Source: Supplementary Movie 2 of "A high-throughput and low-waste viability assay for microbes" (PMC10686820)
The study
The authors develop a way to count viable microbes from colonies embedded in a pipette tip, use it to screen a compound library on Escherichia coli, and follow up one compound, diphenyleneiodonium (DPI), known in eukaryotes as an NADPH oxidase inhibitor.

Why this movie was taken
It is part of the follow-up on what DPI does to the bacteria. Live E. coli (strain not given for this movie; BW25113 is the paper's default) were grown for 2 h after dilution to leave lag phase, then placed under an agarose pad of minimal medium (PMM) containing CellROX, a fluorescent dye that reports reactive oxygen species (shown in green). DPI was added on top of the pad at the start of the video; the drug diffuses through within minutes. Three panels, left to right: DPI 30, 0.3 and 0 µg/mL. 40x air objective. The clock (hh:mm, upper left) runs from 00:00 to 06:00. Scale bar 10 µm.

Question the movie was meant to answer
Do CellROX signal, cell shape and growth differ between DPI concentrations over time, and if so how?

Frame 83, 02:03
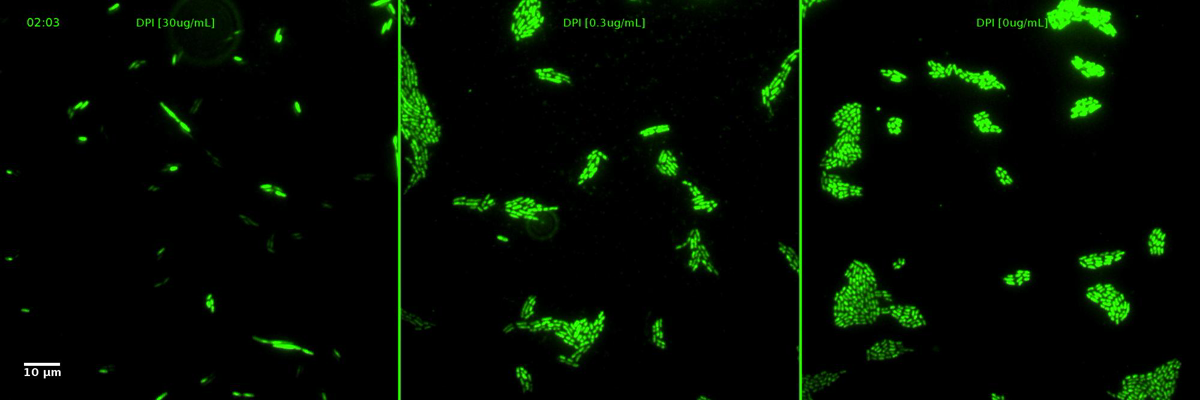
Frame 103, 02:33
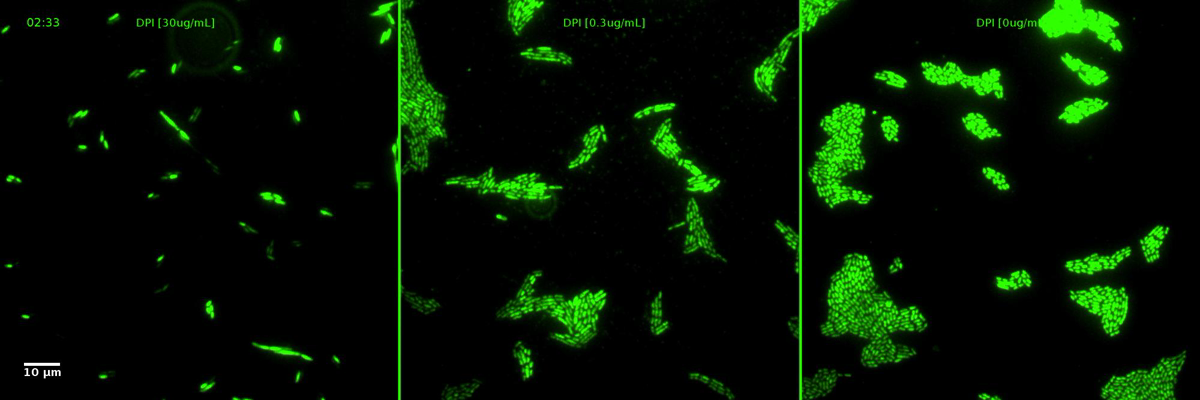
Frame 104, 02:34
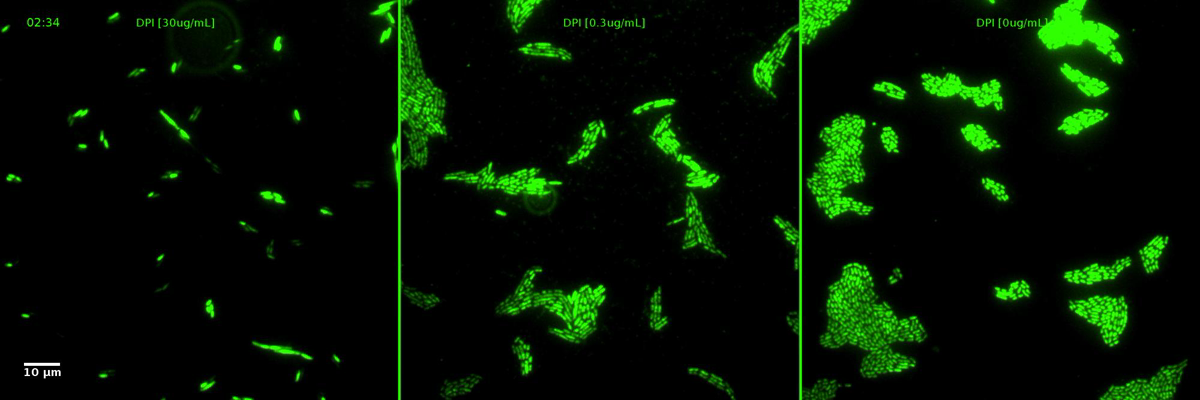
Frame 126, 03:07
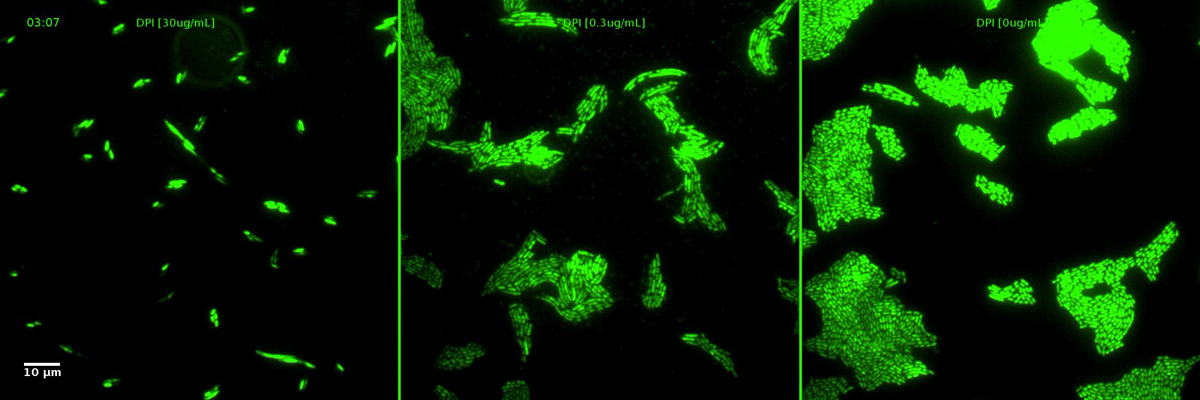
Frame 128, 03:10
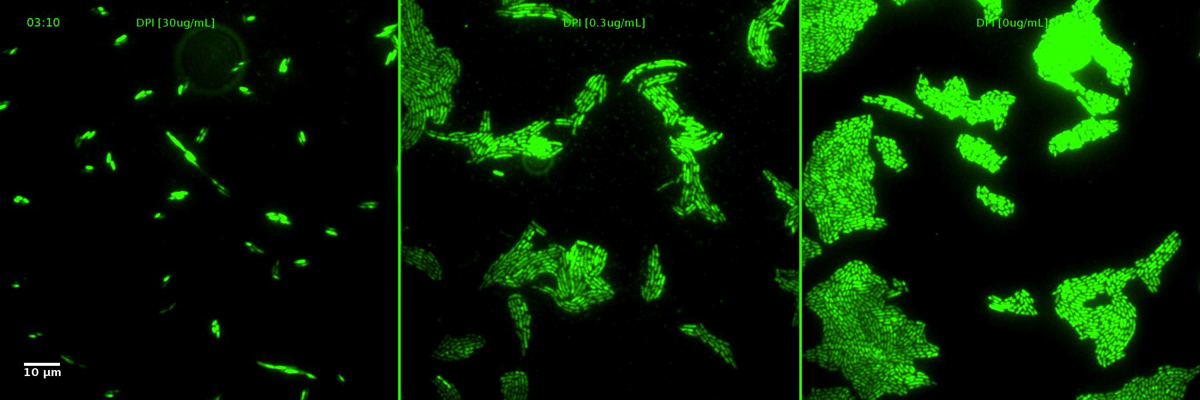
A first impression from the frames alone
Low-dose elongation appears only after about three doublings of near-normal growth. Seen: packets at 0.3 µg/mL grow like untreated ones at first. From about 02:33 rods look longer and slimmer, with aligned files by 04:25; one roughly 13 µm rod develops a waist near one end at about 05:10. The drug is said to cross the pad in minutes, so the lag is not arrival time. Inference: a delay of generations fits dilution of a pre-existing product or enzyme pool, with division more sensitive than elongation. Candidates are a limiting cell-wall or nucleotide precursor made with flavoenzymes, or slow DNA damage inducing SOS. The off-centre waist could be asymmetric division of a filament.

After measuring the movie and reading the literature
Low-dose drug lengthens bacteria further after hours
In one field of E. coli given a low dose of the drug DPI, packets grew almost like untreated ones and the cells became modestly longer mostly after about three and a half hours, though some long cells were there from the start; the authors already report this lengthening at a higher dose.

The lag cannot be called clean: the treated field held longer cells from the start. At 10 minutes 16% of 32 treated objects exceeded 2.8 µm against none of 51 untreated, and mean length was already higher at 88 minutes, 1.94 versus 1.65 µm with separate confidence intervals. By the first reader's own criterion this counts against elongation appearing 'only' after three doublings.

What is seen is further lengthening late. Treated length is nearly flat until a bend at 205 minutes (range 165-240), then rises about four times faster. Autocorrelation along the cell axis, which needs no segmentation, is flat from 02:33 to 03:30 and then climbs. At about 43 minutes per doubling this is nearer five doublings than three. At 05:07, 10% of 935 treated objects exceeded 2.8 µm versus under 0.5% of 1,261 untreated. Roughly half of the final gap is the early difference plus untreated cells shortening, and the autocorrelation does not show that shortening. Tracked packets start equal and separate late, but on two or three treated packets.

Packet growth was near normal before onset, 1.35 versus 1.46 doublings per hour (5 versus 13 packets); beyond 03:07 only one treated packet could be followed. Narrowing occurs in both panels. The waist is one rod whose dips move between frames and may be cells end to end.

Cause is untested here. The paper offers an ordinary account: filaments form below 10 µg/mL, it cites this movie, and it blames SOS. At 3 µg/mL polB is near baseline at two hours and climbs afterwards, faster at 30, and CellROX rises later at lower dose. Growing recA-deleted cells appear sensitive near 0.3-1 µg/mL. In this movie brighter treated cells are longer in six of six frames. Against it, lexA activity rose within 90 minutes at 3 µg/mL, and cell brightness at 0.3 falls rather than rises late. Dilution of an enzyme pool remains possible but has no positive test, because growth rate was not varied.

The nearest opened papers are the source itself and a study of slow filamentation under sub-inhibitory ciprofloxacin. What is left is a time course at 0.3 µg/mL from one field with no repeat. A sulA or recA mutant at several low doses would test cause; different growth rates would separate generations from hours.

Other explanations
1. Field difference plus control shortening as the main cause of the contrast (about 20%). For: long cells in the treated field from 10 min; about half the final gap is baseline plus control shortening; one field per dose. Against: the treated panel itself lengthens late by two metrics; tracked packets start equal.
2. Dilution of a pre-existing flavoenzyme or product over generations (about 10%; may also lie upstream of SOS). For: near-normal growth before onset, no late brightness rise. Against: no positive evidence; generations and hours cannot be separated in this movie.
3. Segmentation, crowding or saturation artefact (about 5%). For: untreated panel reaches 30% saturated pixels vs 3%; blur compresses lengths. Against: synthetic rods show long cells are under-read and saturated treated cells, left out of the means, are longer still.
4. Slow arrival of drug (not scored separately): the paper says minutes, and the 30 µg/mL panel dims by about 60 min; slow accumulation inside cells at low dose is untested.

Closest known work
Nearest: PMC10686820 (source, opened): same drug and movie; filamentation below 10 µg/mL and delayed polB induction at 3 µg/mL. Left as new: only the length time course and onset at 0.3 µg/mL, from one field.
PMC9839882 (opened): 0.2x MIC ciprofloxacin or cephalexin filaments, more than 4 h to first division, asymmetric tip budding, sulA expression. Same: slow sub-inhibitory filamentation. Differs: drug, much longer cells (about 18 µm mean).
PMC5599662 (opened): DPI is bactericidal, E. coli MIC 4; passages returned contain no morphology.
PMC12070744 (opened): SulA-mediated filamentation of uropathogenic E. coli; no DPI.
PMC9136515 and PMC5999292 (not opened, abstract openings only): heterogeneous SOS under chronic damage; dose linked to SOS promoter timing.

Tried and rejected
Median object length was diluted by fragments in crowded regions, so I used area-weighted means with block bootstrap. Total panel area as a growth measure was rejected because the field drifts and new clusters enter; replaced by packet tracks. A check returned pictures but no numbers, so the breakpoint and rod values were recomputed. Rod waist position was unstable. Three searches for DPI in bacteria or E. coli found no other report of filamentation.

